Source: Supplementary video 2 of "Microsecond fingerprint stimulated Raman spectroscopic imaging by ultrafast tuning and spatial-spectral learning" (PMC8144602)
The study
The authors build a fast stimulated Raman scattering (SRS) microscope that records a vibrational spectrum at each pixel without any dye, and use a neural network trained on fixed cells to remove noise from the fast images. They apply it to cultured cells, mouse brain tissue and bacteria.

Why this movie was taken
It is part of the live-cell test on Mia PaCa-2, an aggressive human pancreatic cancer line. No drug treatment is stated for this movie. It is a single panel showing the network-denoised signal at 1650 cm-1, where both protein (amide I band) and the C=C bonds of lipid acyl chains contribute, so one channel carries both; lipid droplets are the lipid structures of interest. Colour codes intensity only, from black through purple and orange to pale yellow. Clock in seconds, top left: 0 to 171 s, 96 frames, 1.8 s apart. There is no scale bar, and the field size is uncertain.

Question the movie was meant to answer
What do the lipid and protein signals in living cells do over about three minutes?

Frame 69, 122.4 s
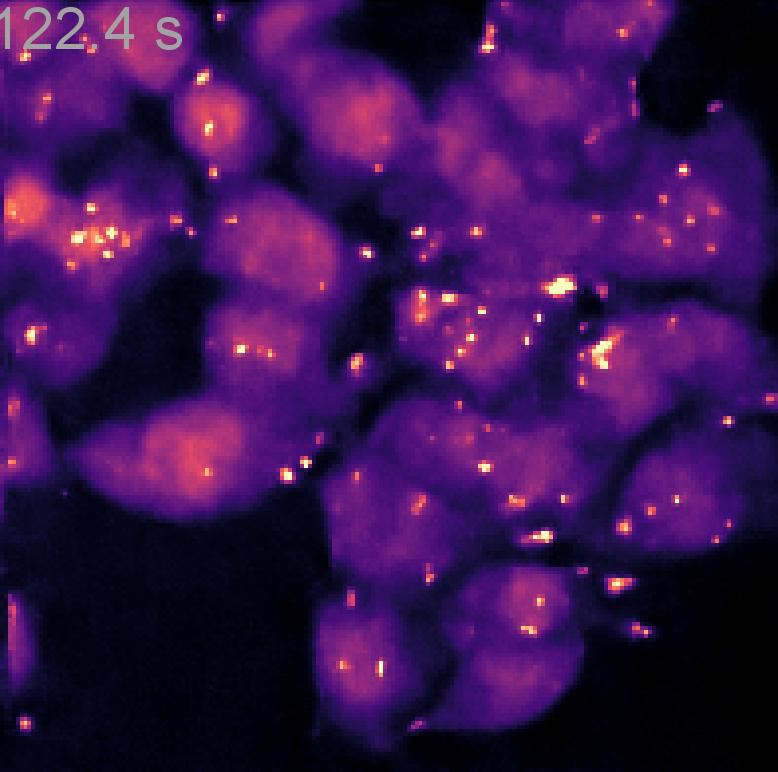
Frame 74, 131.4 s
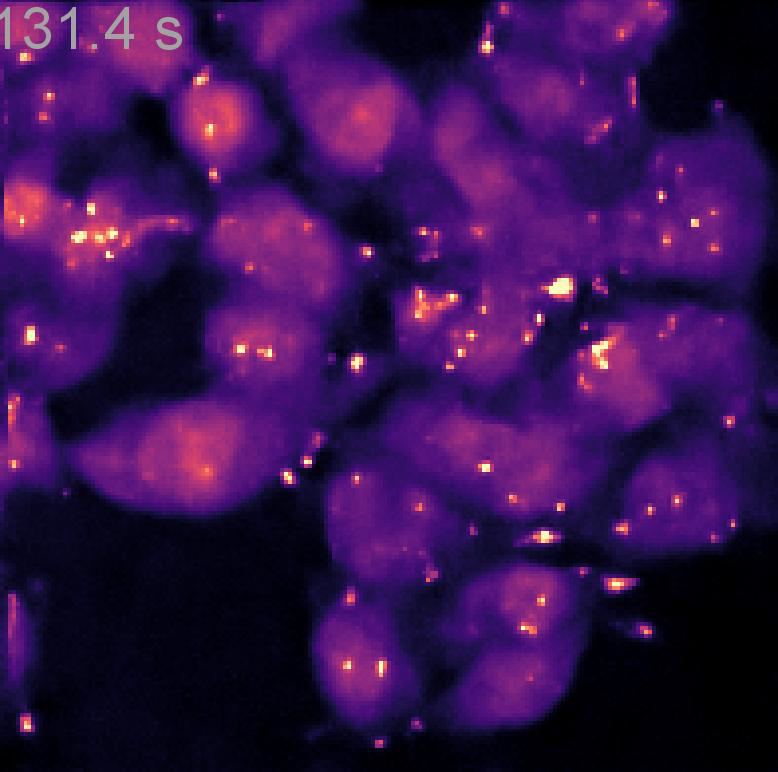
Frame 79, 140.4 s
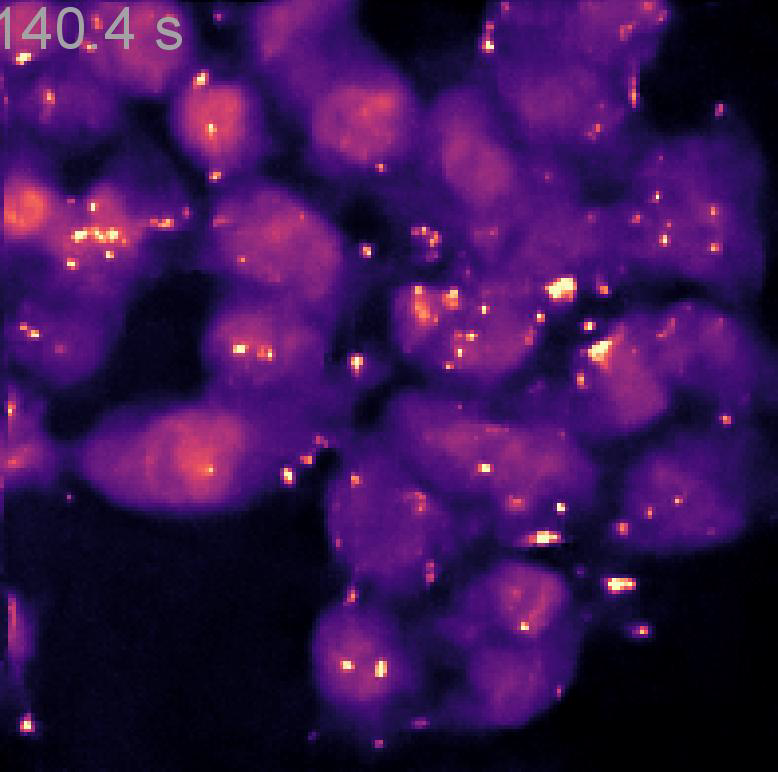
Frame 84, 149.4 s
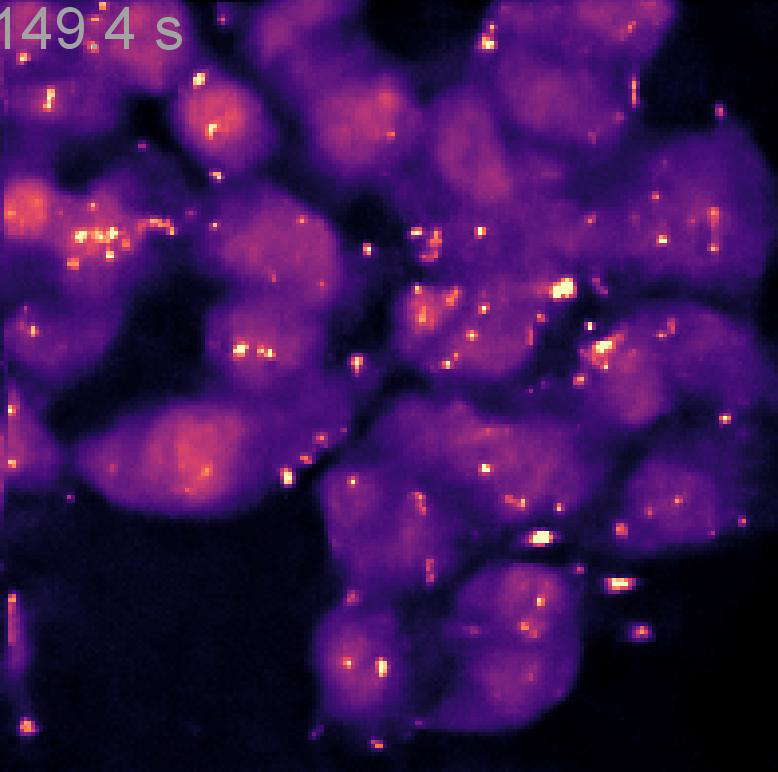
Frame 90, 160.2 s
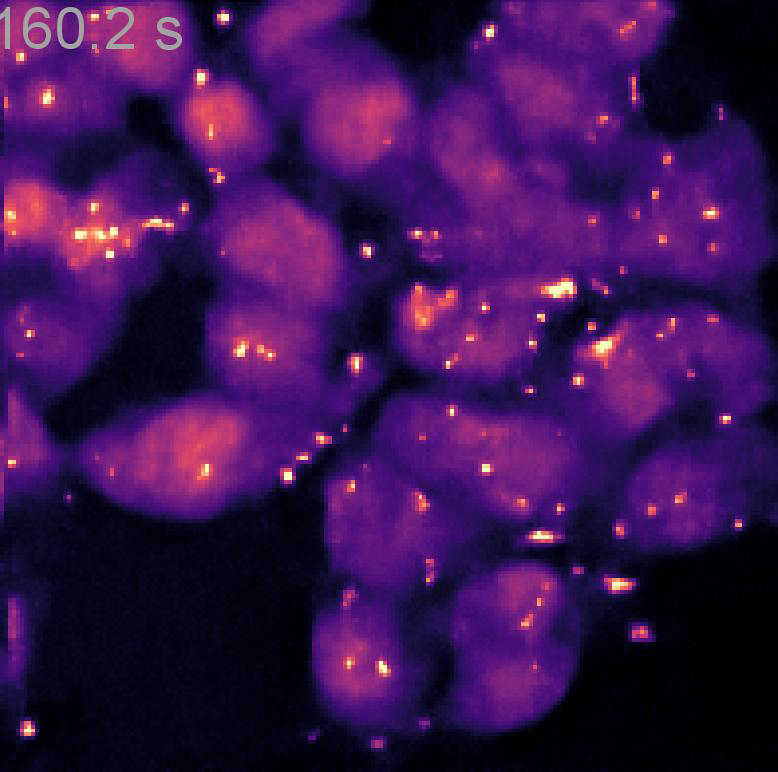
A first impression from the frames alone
Lipid may leave one cell's margin, cross the gap and stop at a site outside both cell bodies. Seen: from about 117 s a spot sits mid-gap, becomes part of a strand and draws back to the left cell. From about 140 to 151 s the neighbour's marginal spot sits progressively further out in the gap. By about 155 s it is no longer seen there, while a small spot just off the line, already faintly present from about 137 s, is brighter and stays to the end. The near strand meanwhile becomes bright and continuous. Inference: this could be lipid handed along a shared thin process such as a nanotube or retraction fibre. The gap spot holds still while the lipid on either side moves, which argues against a whole process being pulled rigidly and favours movement along it or two overlapping processes. Tunnelling nanotubes are known to carry organelles between cultured cells, but nothing here proves that the two cells are joined.

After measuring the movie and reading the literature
Fat spot vanishes; no handover between cells shown
In one episode at one gap, a droplet at a cancer cell's edge moves out and vanishes while another droplet, already in the gap, brightens; no crossing is seen, so fat passing between the cells is not shown and two separate droplets are the likelier reading.

What cannot be tested comes first. A handover needs proof that the cells are joined, depth imaging, or label placed in one cell only. None exists here, and there is one episode at one gap in one acquisition. The other four movies are the same recording processed differently.

The spots are real. They appear in the unprocessed movie and in the fatty-acid map, without drift or a global jump. The neighbour's spot moves out about 4 pixels, mostly at 128-142 s, sits just outside the protein edge, and is lost between frames 85 and 86: raw flux 491 to 18. The gap spot had been present since frame 77. It did not hold still, but drifted towards the neighbour's spot and back.

Three results weaken a handover. The gap spot was already well developed at frames 77-78 in the raw movie, at contrast 71-80 against a later 103, and the denoised movie exaggerates the later rise. Nothing bright lies at mid-path in frames 85-87, although an injected spot would have been detected; a faster hop could still be missed. And a second spot, just as near to the vanished one, brightened at frame 85.

The same site gives one comparison: at frames 14-20 a spot left the same margin and faded, with no gain in the gap spot. Elsewhere, 4 of 14 abrupt losses had a brightening neighbour, against 24% of 1232 site-times, so losses and gains are not generally linked.

Some results favour the first reader. The size of this gain was matched at no other time at this site and in only 5 of 1232 tests elsewhere. Its main rise coincides with the neighbour's dimming, and raw flux roughly balances by frame 89. But the event was picked because it was striking, and flux does not balance at frames 86-87.

I judge separate droplets, on moving processes and drifting through one focal plane, the likeliest account (75%). Processes and focus are inferred. A brief contact that let go is possible, and a handover is unlikely but not excluded.

The source paper says only that droplets are highly dynamic; Figs. 1 and 2 and the supplements viewed do not show this event. Droplet transport along labelled bridges is already known in live prostate cancer cells, and droplets on nanotubes in endothelial cells. In this line nanotubes were called negligible by mean values. What remains is one unproven episode of a known kind.

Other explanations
1. Lipid handed from the neighbour to the gap along a shared tube: about 7%. For: coincident timing, rough raw flux balance by frame 89, the rarity of the gain. Against: nothing at mid-path, a pre-existing gap spot, an equally near second spot, and a hop of about 8 px in 1.8 s when 99% of linked steps are 2.2 px or less (my linking may miss fast hops). Not excluded.

2. Two processes, or one tethered process, that drew together and let go: about 15%. For: the spots converge from about 9.5 to 6.6 px (frames 77-83), then the gap spot draws back towards the left cell. Against: one event; it turns back at frames 83-85, before the loss; no filament is resolved.

3. Denoising artefact or image drift as the whole cause: under 3%. The raw movie shows both spots and drift is negligible. The denoiser does exaggerate the brightening.

4. Free debris or extracellular vesicles in the gap: not excluded. Gap spots occupy the site in 78 of 96 frames, which favours attachment but does not prove it.

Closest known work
Nearest: PMC11762852 (passages read): live 22Rv1 prostate cancer cells, BODIPY-stained lipid droplets transported to neighbouring cells along F-actin-positive bridges. Same: live cancer cells, droplets between cells. Differs: labelled bridges there; none shown here.

PMC4476149 (passages read): lipid droplets as nanotube cargo in endothelial HMEC-1 cells, seen label-free by CARS. Differs: tubes identified by actin and tubulin; the CARS cells were fixed.

PMC6013499 (passages read): nanotube counts in pancreatic lines. On mean values, formation in MIA PaCa-2 was called negligible, though its index rose after 24 h.

PMC13400741 (passages read): 3D SRS of droplet motion; says single-plane imaging cannot resolve axial motion, the weakness here.

PMC12937957: opened, searched words did not match.

Left as new: only a label-free, unproven single episode in this cell line.

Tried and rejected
- Drift, repeated frames, global focus jump at frames 85-86: rejected. One spot leaving focus is still possible.
- Denoiser inventing the spots: rejected. It does inflate the brightening.
- Cell-edge retreat: protein half-edge stays at column 56-57, frames 71-87.
- My own earlier claim that the gain starts before the loss: withdrawn as firm evidence. By 3x3 flux it does, but by peak contrast the neighbour is already dimming.
- My own earlier claim that the gap spot was nearly as bright at frame 78: withdrawn for the denoised movie (60 against 118). In the raw movie it was 71-80 against 103.
- Flux balance: totals swing from about 560 to 850 within frames 84-89, so it cannot decide. The colour table was inverted approximately and bright pixels may clip.
- Wide aperture at the neighbour's spot: contaminated by the cell edge.
- Chemical matching of the spots: fatty acid in both, cholesterol flickers in both, no separation.

